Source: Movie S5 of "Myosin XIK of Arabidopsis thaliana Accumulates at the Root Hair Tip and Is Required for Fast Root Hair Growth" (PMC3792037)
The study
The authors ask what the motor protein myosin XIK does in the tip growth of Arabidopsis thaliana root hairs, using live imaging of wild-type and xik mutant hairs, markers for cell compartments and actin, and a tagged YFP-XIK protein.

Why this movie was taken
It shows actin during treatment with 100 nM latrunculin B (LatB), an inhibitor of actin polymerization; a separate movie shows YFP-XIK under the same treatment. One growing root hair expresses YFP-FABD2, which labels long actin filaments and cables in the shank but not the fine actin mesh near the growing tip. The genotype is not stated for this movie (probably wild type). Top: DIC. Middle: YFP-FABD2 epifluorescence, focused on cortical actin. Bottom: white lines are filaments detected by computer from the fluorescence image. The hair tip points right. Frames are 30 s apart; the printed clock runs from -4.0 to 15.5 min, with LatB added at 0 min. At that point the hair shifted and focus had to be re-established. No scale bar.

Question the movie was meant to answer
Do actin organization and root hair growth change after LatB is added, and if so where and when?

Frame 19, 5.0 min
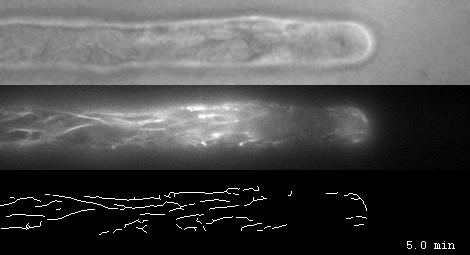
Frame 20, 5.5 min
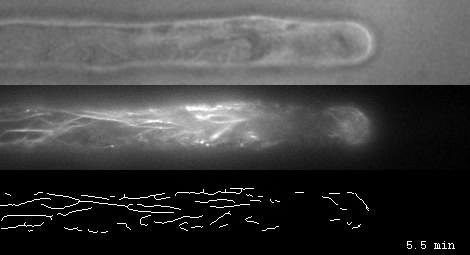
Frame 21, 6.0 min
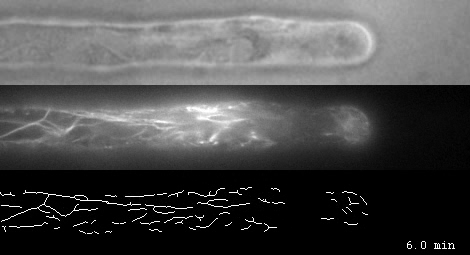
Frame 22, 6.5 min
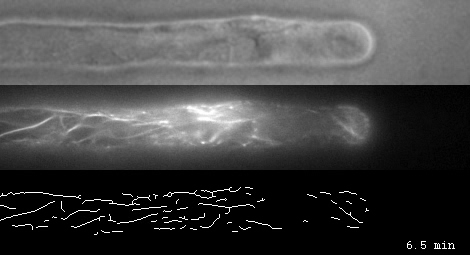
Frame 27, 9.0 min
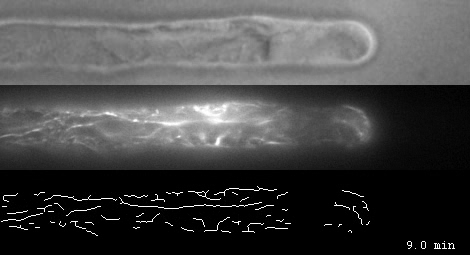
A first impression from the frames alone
A rounded body forms in place in the apex without visible passage through the subapex, starting as growth stalls. Seen: a dark patch is already present under the dome at about 5 min, gains a curved outline by 6.5 min and becomes a sharp round body by 12 min, excluding YFP-FABD2. No comparable body is seen crossing the clear zone between the transverse boundary and the apex. The precursor therefore appears at about the half minute when growth stops, earlier than the 6.5 min given in the summary. Inference: local origin argues against a nucleus arriving from the shank. It fits a vacuole inflating or fusing from small or tubular precursors in the apex, or a compacted mass of vesicles or endomembrane that can no longer be dispersed. The vesicle-mass option matters because the body's interior does not look clearly smoother than the cytoplasm. Appearance from another focal depth remains possible.

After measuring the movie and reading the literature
Vacuole-like body rounds up in drugged hair tip
In the one hair filmed here, after an actin drug a dark, probably vacuolar tongue pushes through the zone behind the tip, loses its tail and rounds up under the dome, so the body does not simply appear in place; the authors had already reported vacuoles arriving at the tip.

What cannot be tested here comes first: there is no tonoplast label, z-stack, solvent control or non-actin growth arrest. What the body is made of, and what causes it, are inferences. Two treated hairs are available, one per movie.

Growing root hairs keep their large vacuole out of the tip. After LatB this hair slows, stops near 5 min, and ends with a round body under the dome. The first reader proposed that it forms in place with nothing crossing the subapex.

The body is real, round and sharp by 12-12.5 min. Two details of the observation fail. First, it does not exclude YFP-FABD2 early: inside/ring is 1.03-1.16 from 5 to 12 min and drops below 1 only from 12.5 min, and the final hole is only slightly deeper than this hair's pre-drug apex. Second, passage is visible. A dark granular tongue in the subapex advances from x=331 at 1 min to 353 at 4.5 and 361 at 7.5 min, closing the gap to the tip from about 29 to 8 px. It is continuous with the apical patch to about 6 min, then its tail moves forward and the rest becomes the body. The front is robust; rear edge and area between 6 and 11 min depend on threshold. A dark front also neared the tip at -3.5 min, before the drug, and withdrew.

S4, another hair with another marker, gives 1 of 1 repeat of an apical round compartment. Two adjoining compartments share a partition at 2.5-3 min; by about 7-7.5 min there is one. Structure inside it falls from s.d. 7-8 to about 4 while the shank stays near 7-8, although the fall is not smooth. The apical fluorescence index falls from 0.77-0.95 to about 0.5; three untreated hairs stay at 0.71-0.91. Entry through the subapex was not seen in S4, because compartments were already apical when focus returned.

I conclude, at about 80%, that in these two hairs vacuolar material occupies the apex and merges or rounds up there. A vesicle mass remains possible for S5.

The paper already states that vacuoles approach and appear in the apex under LatB, and a review reports the same for pollen tubes. What I did not find in print is merging in one hair and rounding in another: a modest extension. Tonoplast-labelled confocal stacks with LatB and solvent would settle it.

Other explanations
(a) Purely local origin by inflation (first reader's option): about 7% in S5. For: the patch darkens at one place (x about 342) at 4.5-6 min, and entry was not seen in S4. Against: advancing front from 1 min, tail drawn forward, projected area falling. Merging at the apex after arrival is part of the best explanation.
(b) Compacted vesicle or endomembrane mass: about 8%. For: granular precursor, cytoplasm-like texture, no FABD2 exclusion until 12.5 min, shrinking area. Against: sharp round rim; S4 shows walled merging compartments that exclude YFP-XIK. No vesicle marker was imaged under LatB.
(c) Nucleus: about 3%. For: round and finally FABD2-poor. Against: forms from a lobed tongue in S5 and from several compartments in S4. No nuclear marker.
(d) Focus or shadow artefact: about 2% as the whole explanation. Against: recurs in S4, in DIC and fluorescence. It does limit the claim about origin.

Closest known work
Nearest: PMC3792037 (source, opened): same drug, dose and hairs; vacuoles approach and appear in the apex. Left as new: merging into one compartment (S4, 1 hair) and tail loss and rounding (S5, 1 hair). PMC9967756 (review, opened): LatB makes large vacuoles penetrate the pollen tube apex; in guard cells small vacuoles start to fuse as F-actin depolymerises. Differs in cell type. PMC12583038 (opened): cites LatB giving fragmented, inflated vacuolar compartments; hours in root epidermis, and fragmentation runs against simple LatB-driven fusion. PMC3953408 (opened) and PMC8364238 (opened): no matching invasion in the passages read. PMC2694364 (opened): keywords unmatched. Older root hair work was not reachable, so absence from print is not claimed.

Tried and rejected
Brightest-ridge tip tracking jumped to the body's rear rim in frame 40 and outer-edge tracking was noisy; an interpolated rim was used. A 1D half-level front/rear detector was unstable and replaced by segmentation. DIC front against fluorescent-cap edge gave rho 0.66, but cap values were erratic, so it is not evidence; pixelwise DIC-fluorescence correlation changed sign between frames (-0.18 to 0.56). Interior texture did not separate body from cytoplasm. The S4 1D ridge measure did not give a clear date for partition loss. The S5 apical-hole index barely drops below its own pre-drug values.

